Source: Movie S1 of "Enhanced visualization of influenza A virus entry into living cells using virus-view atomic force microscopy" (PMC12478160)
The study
The authors combine atomic force microscopy (AFM) with confocal microscopy to film influenza A virus and the plasma membrane on living cells. They use a custom, very narrow and soft cantilever intended to press less on the sample, and study how virus particles move on the cell surface and are taken up.

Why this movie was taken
It is an early test of the instrument on live cultured MDCK (canine kidney) cells, before the virus experiments; the text mentions no virus or drug for this step. There is one panel, labelled AFM, and no fluorescence. It is a topographic map made by a scanning tip: grey level reports height, not a stain, with brighter areas higher and darker areas lower, over a 400 nm height range. The field is 6.0 × 4.5 µm of the cell surface, at 27 °C. One image every 10 s, 26 frames, with the printed clock running from 0 to 250 s. Scale bar 1000 nm.

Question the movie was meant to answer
Can this AFM record the surface shape of a living cell over time, and what does that surface look like from frame to frame?

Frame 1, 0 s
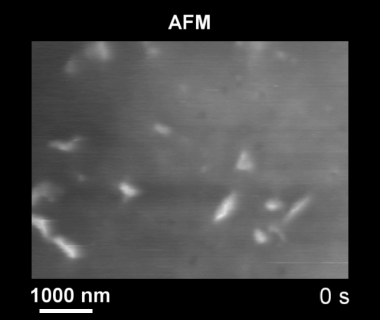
The apical surface of a living MDCK epithelial cell is a thin, fluid plasma membrane held over a cortex of actin and myosin. Where actin filaments bundle or branch and push outward, the membrane rises into microvilli, short ridges or small ruffles; where coat proteins such as clathrin or caveolin bend it inward, it forms pits. Earlier AFM on COS-7 cells measured clathrin-coated pits at 150–400 nm and caveolae at 80–120 nm across (PMC5953504). In other epithelial cells, these structures grow, shrink and shift over seconds to minutes as actin turns over and membrane traffics. With no virus or drug mentioned for this step, the movie asks whether a gentle tip can follow that resting activity without flattening it.

At the start, the cell keeps most of this patch fairly smooth and gently sloping, with about a dozen separate protrusions. Several are ridge-like, 0.5–0.7 µm long, including two roughly parallel ones; others are compact or triangular, and a pair joins nearly end to end. These are probably actin-supported microvilli or short folds, some perhaps leaning over, though tip shape and drag can broaden or tilt their outlines. Several faint, shallow depressions, roughly 0.1–0.2 µm wide, could be endocytic pits, but height alone cannot identify them. One image cannot yet show which structures are stable.

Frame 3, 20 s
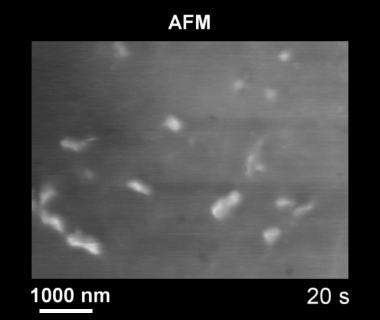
Over 20 s the cell reworks individual protrusions while keeping most of them in place relative to one another. Many raised features, and several of the faint depressions, shift together by about 0.2 µm, so this is most simply drift of the cell or scanner, not crawling microvilli.

Beyond that shared motion, the slender ridge of the parallel pair shortens and changes angle, its thicker partner becomes broad and two-lobed, and the triangular protrusion loosens into an irregular, branched shape. The thin curved fold beside them fades away. Such independent, local changes probably reflect actin assembling and disassembling beneath each protrusion, though flexible ones could also bend under the tip.

Elsewhere, two bumps about 0.2 µm wide rise from the smooth membrane. One replaces a shallow depression present at 0 and 10 s, within about 0.1 µm once drift is allowed for; the other, faintly present at 10 s, lay beside another depression. In COS-7 cells, actin-driven swellings often cap clathrin pits as they close (PMC5953504), and in intestinal epithelial cells microvilli can grow from the side of such pits (PMC13200699). Either could apply, but no coat protein is visible. Other depressions simply travel with the field, so they are real surface features lasting at least 20 s.

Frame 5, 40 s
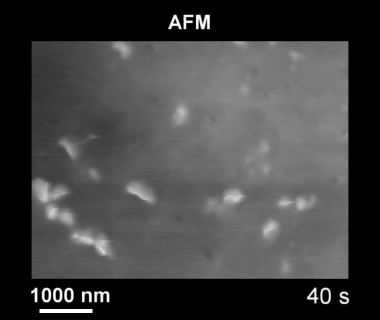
The cell is taking down some protrusions while enlarging others, so height is being regulated feature by feature rather than across the whole patch. The two-lobed ridge loses one lobe in steps, first lower, then only a faint mound, while its other lobe stays tall. The branched protrusion breaks into low separate bumps, and the small bumps on the smoother membrane sink or vanish after 30 s, including the one that replaced a depression. Actin support is probably being dismantled locally there, letting cortical and membrane tension flatten the membrane.

Meanwhile, the isolated ridge near the chain broadens, mostly after 30 s, and the chain divides into more distinct lobes. A nearby ridge swings to a steeper angle, while its whisker-like extension thins. This could be actin remodelling or a flexible fold leaning under the tip.

Some depressions persist for 40 s. Another, open from 0 to 30 s, is replaced at 40 s by a bump about 0.15–0.2 µm wide, roughly 0.1 µm from its expected place. This is the second such replacement, and it fits the swellings about 380 nm wide that cap closing clathrin pits within about 23 s in COS-7 cells (PMC5953504) in timing, though it is narrower.

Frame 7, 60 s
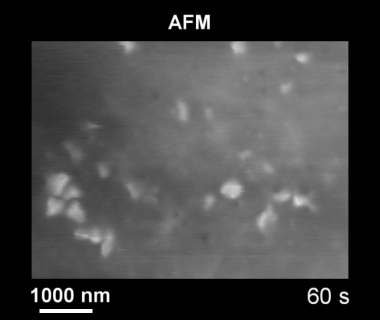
The cell dismantles some protrusions within 20 s while others a micron or so away stay tall. The isolated ridge that had broadened first lowers into a wider, softer patch, then leaves a small remnant beside a faint mound; the ridge above the chain also sinks. This stepwise lowering probably reflects loss of actin support, though a fold leaning over would also look lower and wider. The chain holds its height as its four lobes separate more clearly, and the compact protrusion across the patch becomes rounder and fuller.

The left cluster shifts about 0.15–0.2 µm toward the patch's interior while several depressions move much less, so whole-field drift cannot explain everything; cortical movement or scan distortion could.

A depression visible in every image from 0 to 40 s is replaced at 50 s by a bump about 0.2 µm wide, within about 0.05 µm of where drift would carry it, and the bump is much lower by 60 s. Meanwhile the bump that replaced a depression at 40 s has gone by 50 s. A pit that stays open, is covered abruptly and then flattens is what capping of a closing clathrin pit would look like. This is the clearest of three cases so far, but coat proteins remain unseen, and a brief new microvillus growing at the pit would look similar.

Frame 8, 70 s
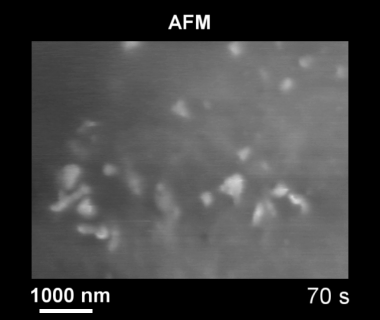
The cell redraws its protrusions within 10 s, mainly by reshaping existing relief. In the four-lobed cluster, two lobes give way to one slender, slightly lower ridge about 0.8 µm long, while the other two stay compact and tall. Actin could have bridged the gap, but a flexible microvillus laid over by the tip would look much the same. Across the patch, the rounded protrusion turns angular and a broad neighbour splits into two fingers, so merging and splitting occur side by side.

The smoother membrane between them rises into a low, elongated swelling, where only faint mounds stood before. Its soft outline suggests a shallow lift of membrane and cortex, or an early fold, rather than a mature microvillus. A depression there is no longer visible.

The left cluster moves another 0.2 µm inward, features on the far side move slightly toward it, and a depression between them stays put. Cortical contraction could draw them together, though scan distortion is not excluded.

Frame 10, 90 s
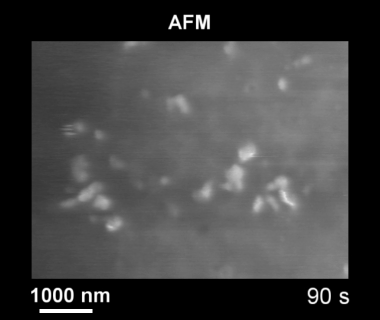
The cell lets the low relief in the middle of the patch sink back while it builds taller protrusions a micron or two away. The elongated swelling narrows and lowers by 80 s, leaving only a small bump and a faint mound by 90 s. The softer mound beside it fades too, so this was a transient lift rather than a fold maturing into a microvillus, perhaps because cortical tension flattened membrane that had little actin support.

In contrast, a small protrusion above the tall central one grows broader and higher, mostly after 80 s, which suggests fresh actin assembly. In the left cluster, one tall lobe lowers and the slender ridge divides into a thick inner part and a low tail. A flexible protrusion nearby breaks into line-by-line streaks, probably because the tip is flicking it.

The two sides keep converging, the left moving more. The persistent depression keeps its lateral position but shifts about 0.15 µm along with nearby protrusions, so drift also contributes.

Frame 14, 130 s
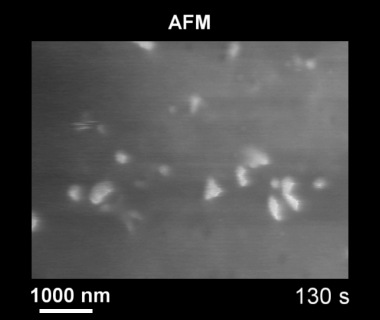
The cell keeps reallocating height among neighbouring protrusions over 40 s. In the right-hand group, two separate fingers become bridged by 100 s, form a U-shaped block, then resolve into one tall ridge by 130 s. Branched actin filling the gap, followed by bundling, could do this, as could flexible microvilli leaning together.

In the left cluster, the low tail separates and builds into a compact bump, and another bump rises nearby. Meanwhile one lobe, the two-lobed mound and the lowest protrusion lose height; the last opens into a crescent, then a faint forked remnant. These staged losses suggest that actin support is dismantled unevenly within a protrusion. The tall central one also narrows and shortens, while its neighbours broaden, one softening again by 130 s.

The two sides almost stop converging: between 40 and 90 s the patch shortened by about 12% along the scan lines, but by only 1–2% here. Instead, protrusions on both sides and the long-lived depression between them shift the same way, by about 0.1 µm or slightly more. Drift now dominates, but uniform drift cannot have produced the earlier shortening, so cortical contraction and scan distortion both remain possible for that episode.

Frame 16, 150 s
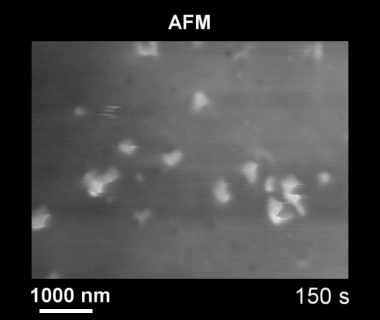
The cell is joining neighbouring protrusions by raising membrane between them, though these links differ in stability. In the left cluster, a compact lobe and its thick neighbour fuse within 10 s and remain joined as a Y-shaped fold. In the right-hand group, the lower finger and the ridge are bridged around a small hollow at 140 s; the bridge then partly drops, leaving a cup-like protrusion with a low lip beside the ridge. A small ruffle folding and reopening could do this, perhaps on branched actin, but leaning microvilli dragged by the tip could mimic it, and the ridge is streaked.

The broad mound nearby collapses to a faint thread while the protrusion beside it fills out, and the small bump between the groups grows large, mostly by 140 s. The forked remnant persists and becomes more compact, so its dismantling has stalled.

Several small depressions are now distinct in the upper membrane. A low bump appears near another depression's former site, but drift makes that match uncertain.

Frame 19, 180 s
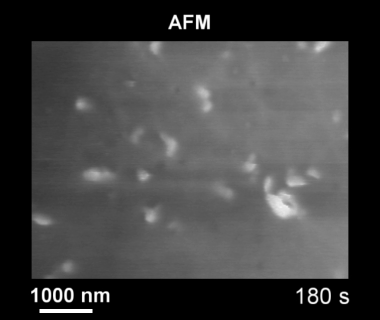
The cell turns the cup-like protrusion in the right-hand group into a thick ring, while the relief around it is redistributed. The cup first links to the neighbouring ridge around a hollow at 160 s. By 170 s that ridge splits: its upper part stands apart, and its lower part appears to join the cup, whose wall broadens as the hollow shrinks. This resembles a small actin ruffle curling in on itself; in other cells such cups can seal to take up fluid, but this one still has an opening, and leaning microvilli pushed by the tip remain possible.

The forked remnant rebuilds into a tall bump, mostly by 170 s, so its loss was reversible, probably through renewed actin assembly. The bump above it grows too, while the tall central protrusion sinks steadily and the mound above the Y-shaped fold collapses after 160 s. The fold itself becomes one straight ridge.

Two more depressions give way to bumps. One near the upper margin, with a small bump already beside it at 160 s, is covered at 170 s; another, faint from 130 to 160 s, is replaced by a low bump at 180 s within about 0.05 µm of its expected place. Both could be closing pits or new protrusions starting beside them.

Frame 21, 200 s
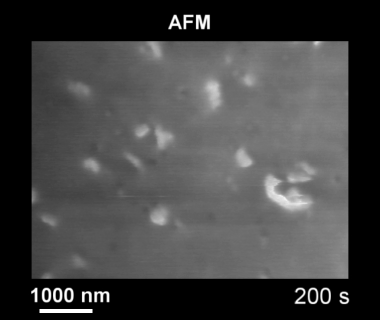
The cell opens the ring in the right-hand group instead of sealing it. By 190 s a slender ridge that had stood against the ring's outer wall fuses with it in one curved fold, while the split-off upper part of the neighbouring ridge stays separate; by 200 s the fold is a slim crescent about 1 µm long around a lower inner mound. Shifting actin support could unroll a ruffle this way, or microvilli could be rearranging under the tip, but nothing here shows fluid uptake.

Nearby, a soft mound sinks almost completely while the bump beside it fills out into a compact protrusion. The twin-lobed protrusion above fuses into one ridge and then broadens, and the rebuilt forked bump stays tall and becomes rounder, consistent with continued actin support.

In the upper membrane, a depression that had stayed open since 150 s is still visible at 190 s, with a faint rim beside it, and is replaced at 200 s by a bump about 0.2 µm wide, within about 0.1 µm of where drift would carry it. The lasting opening and abrupt cover suit a closing clathrin pit. The bump is narrower than the roughly 380 nm caps measured in COS-7 cells (PMC5953504), however, so it could equally be a new microvillus.

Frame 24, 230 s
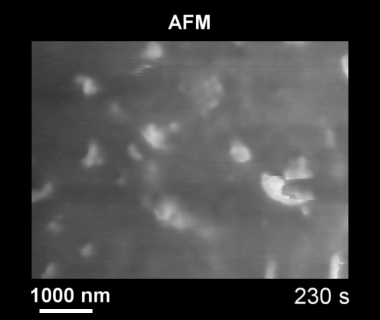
The cell reshapes several protrusions between 210 and 220 s, though no more than in its other active intervals: about 13% of the raised area is gained or lost, against 11–21% earlier. Calm and active intervals recur in a fixed five-image cycle, which suggests uneven spacing of the images rather than pulses in the cell.

In the left cluster, a compact bump and its triangular neighbour join into an arched fold by 210 s, then condense into one thick mound. The tall ridge above the patch's centre sinks into a broad, low swelling, while the rounded bump below spreads into two lobes with a soft shoulder that lengthens by 230 s. Protrusions at the left and lower margins grow or enter with slight drift. Local actin remodelling could dismantle some supports while building others.

The bump that replaced a depression at 200 s is narrower at 210 s and gone by 220 s, so it was a brief swelling rather than a lasting microvillus. Other small depressions stay about as numerous as before.

The crescent persists but thickens inward, narrowing its hollow, and nearly touches the block above by 230 s. The ruffle may be partly refolding, though streaked edges suggest tip drag.

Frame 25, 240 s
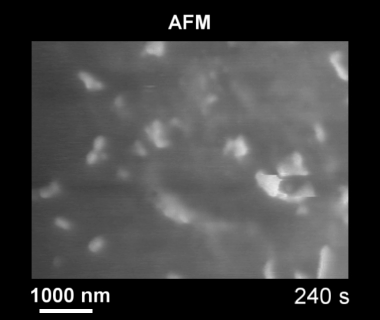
The cell reopens the ruffle in the right-hand group rather than folding it shut. The inner mound drops, the hollow widens, and the lower rim thins while the thick side stays tall, so the partial refolding I suggested at 230 s did not progress. Unequal actin support could hold one side up, although the abrupt edges suggest that the tip deflects this tall fold.

Elsewhere, protrusions split and consolidate side by side. The compact one above the ruffle gains a lower second lobe and the triangular one on the left divides into lobes, while the two-lobed central mound smooths into one ridge with a longer, low shoulder. Two small bumps at the lower left grow taller as the broad upper swelling flattens further.

Protrusions on both sides again move inward by up to about 0.15 µm, plus a small common shift. The patch shortens by about 5% along the scan lines and hardly at all across them. Uniform drift cannot produce that convergence, so cortical contraction along one direction returns as a possibility, alongside scan distortion.

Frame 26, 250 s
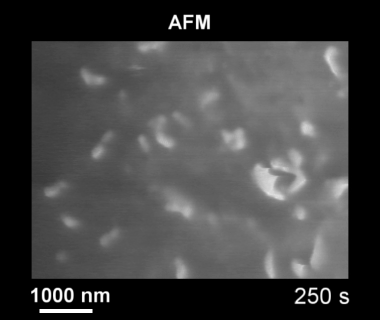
The cell partly rebuilds the right-hand ruffle into a ring during the last 10 s, reversing the opening at 240 s. The block above splits into two lobes, and its lower part appears continuous with the far wall, now a sharply bent arm around a dark hollow. The opposite wall stays thick and tall, but the lower rim between them drops, so the ring is not sealed. Uneven actin support could do this, as could tall folds leaning under the tip.

Nearby, a two-lobed protrusion becomes a notched block. In the left cluster, one protrusion bends into a hook and two small neighbours sharpen, while a bump below nearly disappears. The central mound shortens, yet its low shoulder persists as a faint, curved ridge running about 1.5 µm beyond it.

Both sides move inward again, by about 0.1–0.15 µm, a further 4% shortening along the scan lines with almost none across them. Contraction along one axis of the cortex could do this, but so could scan distortion. Over 250 s, this AFM has followed local, often reversible remodelling of the surface, though it cannot separate actin activity from tip-induced bending.

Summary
The apical membrane of an MDCK cell is probably shaped by the cortex beneath it. Actin assembly pushes up microvilli and ruffles, while loss of that support and cortical tension let them flatten. Over 250 s this patch kept a fairly smooth background while individual protrusions grew, sank, split or joined, mostly within 10–30 s and independently of neighbours a micron away. At 0–60 s ridges shortened, broke up or disappeared as others filled out. A low central swelling rose at 70 s and was almost gone by 90 s. Some losses reversed: a protrusion reduced to a faint forked remnant at 130 s was a tall bump by 170 s. In the right-hand group, separate fingers became a thick ring by 180 s, a crescent about 1 µm long by 200 s, and an incomplete ring by 250 s. Small depressions lasted tens of seconds, and several were replaced within one image by a brief bump. Besides drift, the patch shortened along the scan lines by about 12% at 40–90 s and again at 210–250 s.

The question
This movie answers the question partly. It shows clearly that the AFM records live-cell relief for 250 s, well enough to follow single protrusions and some shallow depressions about 0.1–0.2 µm wide. The surface is a smooth, gently sloping membrane carrying changing ridges, bumps and folds: separate ridges at 0 s, a four-lobed cluster at 60 s, fingers at 130 s, a crescent at 200 s and an unsealed ring at 250 s. How much of that change belongs to the cell is unclear. Streaks at 90, 130 and 200 s suggest that the tip bends or drags tall, flexible structures, and the images can miss intermediate steps. Calm and active intervals recur in an exact five-image cycle, so the images are probably not evenly 10 s apart and short rates are approximate. In the same study's EIPA movie, tall relief covers about 4% of the untreated surface but 0.2% after EIPA, a drug that blocks sodium–proton exchange and macropinocytosis. Tall protrusions thus seem to need cell activity and are not made by the tip, although their bending may be. Height alone cannot identify actin or clathrin.

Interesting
1. The right-hand ruffle repeatedly curled and opened (140–250 s). It could be an abortive macropinocytic cup or a cluster of leaning microvilli. The loss of such relief after EIPA favours a ruffle but does not prove a cup, so confidence is low to moderate. Image F-actin and fluorescent dextran together with AFM, inhibit Arp2/3, and compare scan directions and forces.

2. Depressions gave way to bumps at about 20, 40, 50, 170, 180 and 200 s, mostly within about 0.1 µm of the expected place; most bumps sank within 10–30 s. In one test, isolated depressions became bumps about 5% of the time per image, against under 1% for matched flat sites, though the cases are few. They could be closing clathrin pits, which swellings cap in COS-7 cells (PMC5953504), or microvilli starting beside pits (PMC13200699). Confidence is moderate for the link and low for the cause. Correlate AFM with fluorescent clathrin and dynamin, and block dynamin.

3. Both sides moved inward at 40–90 s and 210–250 s, along the scan lines only, and a low ridge stretched beyond the central mound by 250 s. A cortical contraction along an actin cable, or a nearby cell junction, could explain this. Confidence is low, since the matching of the axis to the scan direction points equally to distortion. Image myosin II, F-actin and ZO-1, add blebbistatin, rotate the scan direction, and scan a rigid reference.

